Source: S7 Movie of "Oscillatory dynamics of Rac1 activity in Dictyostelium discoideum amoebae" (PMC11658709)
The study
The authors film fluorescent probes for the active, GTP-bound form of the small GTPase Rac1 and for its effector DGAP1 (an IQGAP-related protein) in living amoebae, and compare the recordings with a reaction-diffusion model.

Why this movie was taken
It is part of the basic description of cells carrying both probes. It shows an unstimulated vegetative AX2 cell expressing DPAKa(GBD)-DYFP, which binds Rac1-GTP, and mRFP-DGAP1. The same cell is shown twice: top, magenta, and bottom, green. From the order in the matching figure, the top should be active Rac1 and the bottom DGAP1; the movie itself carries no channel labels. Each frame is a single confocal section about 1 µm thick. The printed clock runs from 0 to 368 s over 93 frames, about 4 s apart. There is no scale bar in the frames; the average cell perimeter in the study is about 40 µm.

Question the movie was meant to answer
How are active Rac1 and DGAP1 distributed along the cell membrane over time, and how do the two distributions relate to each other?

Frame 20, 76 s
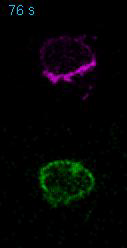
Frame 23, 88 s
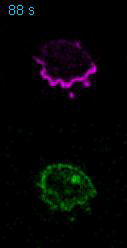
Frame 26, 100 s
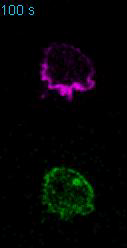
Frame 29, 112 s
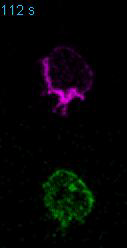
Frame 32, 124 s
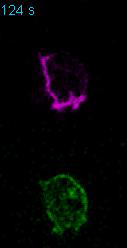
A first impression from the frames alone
The front may rotate in jumps: whole trailing segments switch off within one or two frames, roughly every 30-40 s. Seen: trailing stretches lose Rac1-GTP abruptly near 64-68, 104-108, 132-136, 188-192, 224-228, 264-268, 296-304, 320-328 and 352-356 s, while the domain looks comparatively stable between several of these steps. A further loss near 148-152 s breaks the spacing. Inference: the wave may be a relay of patches with limited lifetime, each starting ahead of the last, rather than a smoothly travelling profile. GAP recruitment or delayed inhibition could set the lifetime. The times come from visual inspection at 4 s sampling, so regular spacing is only a hypothesis.

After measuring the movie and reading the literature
Rotating Rac1 zone loses its rear in chunks
In one filmed amoeba, 1 of 3 rotating cells measured, the active-Rac1 zone circling the cell edge gained ground fairly steadily at its front but lost it in whole stretches at its rear, with no established rhythm; the cause was not tested.

An amoeba carries a zone of active Rac1 that circles its edge. The first reader suggested that the rear of this zone goes out in jumps every 30-40 s, as a relay of short-lived patches.

What counts against it comes first. A front/rear contrast is significant in 1 of 3 rotating cells measured. S1 drops large stretches but switches on equally large ones (p=0.22); the S2 dipole gives p=0.12 and reverses at two of five thresholds. Both lie within smooth-rotation surrogates; the main cell exceeds its own only modestly (p=0.03). The clock fails: eight intervals average 35 s with CV 0.41 (p=0.16), and the mean moves from 26 to 63 s with the size cut. Local fall and rise both take about 12 s, so the lumpiness lies in neighbouring stretches switching together. Velocity bimodality and non-rotating controls were not tested.

In the main cell the jumps are real. Whole sides of the cell lose the probe within one or two frames. In kymographs the leading border is a fairly clean slope and the trailing border a staircase. Membrane is lost in larger lumps (43.5 degrees) than it is gained (22.8), at five of five thresholds, p=0.004, and also by perimeter length (49.0 against 28.9, p=0.00025). A smooth arc painted on the real outlines gives no contrast (14.0 and 13.9), a painted staircase is recovered, though paint lacks the texture of real ruffles. Nine of the reader's ten times match a perimeter-length peak. Area is steady at the jumps.

The cause is untested. The outline retracts by about 8 % where Rac1 goes off and DGAP1 then rises, as if a ruffle folded back into quiet cortex; in S1 the retraction is only about 3 %. Vegetative Ax2 cells make macropinocytic cups over patches of active Ras, PIP3 and Rac, mostly by splitting, and patches end abruptly. I infer a chain of ruffles or cups, added ahead and collapsing behind. No cup closure was scored. A GAP-set lifetime was not measured; corner pinning is weakly supported.

The source describes a peak moving at constant speed. Its Fig 2A gives stills only, and its Fig 6A experimental kymograph is blocky beside smooth theory. Several supplements remain unopened. What remains new is one measured cell of a known kind of behaviour. Faster volumetric imaging of many cells with actin and GAP markers would decide.

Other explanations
(1) Rac1 relay with a patch lifetime set by GAP recruitment or delayed inhibition: for, DGAP1 rises after switch-off (68 to 86), and the model has GAP deactivation at the rear; against, no stable interval, nothing in S1, no GAP imaged. About 0.15. (2) Pinning at curved corners: trailing-end curvature 2.02/R, front 1.52/R, all 1.64/R; p=0.03 and 0.003, but frames are not independent and ruffles themselves make corners. About 0.12. (3) A smooth wave plus ordinary large fluctuations: for, S1 and S2 lie within their surrogates and the main excess is p=0.03; against, perimeter-length contrast p=0.00025 and painted control. About 0.15. (4) Local ruffles leaving the optical section: total area steady, single events not excluded. About 0.08.

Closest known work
PMC5154761 (opened), nearest: vegetative Ax2 cups on coincident Ras/PIP3/Rac patches, mostly born by splitting, abrupt patch loss at invagination. Same: discrete short-lived patches. Left as new: only the measured smooth-front, lumped-rear contrast of a rotating Rac1 domain, in one cell. PMC2668753 (opened): pseudopods grow 12.8 s, stop suddenly, interval 15.3 s; starved cells, no Rac probe. PMC8479871 (opened): PIP3 waves pinned and guided by curvature, actin inhibited, 10-s frames. PMC11658709 (source, opened). PMC7616836 and PMC7425996: abstract openings only.

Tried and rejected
A narrow sampling band missed deep folds and was widened; one script failed on a filter option. A 30-40 s clock: depends on the peak-height cut. Whole-cell focus, saturation, repeated frames: not the cause. Angular coordinates: perimeter-length repeat agrees. Corner pinning: weak. Generality: failed in S1 and S2. Not run: velocity bimodality, scoring of non-rotating controls, cup closure scoring.

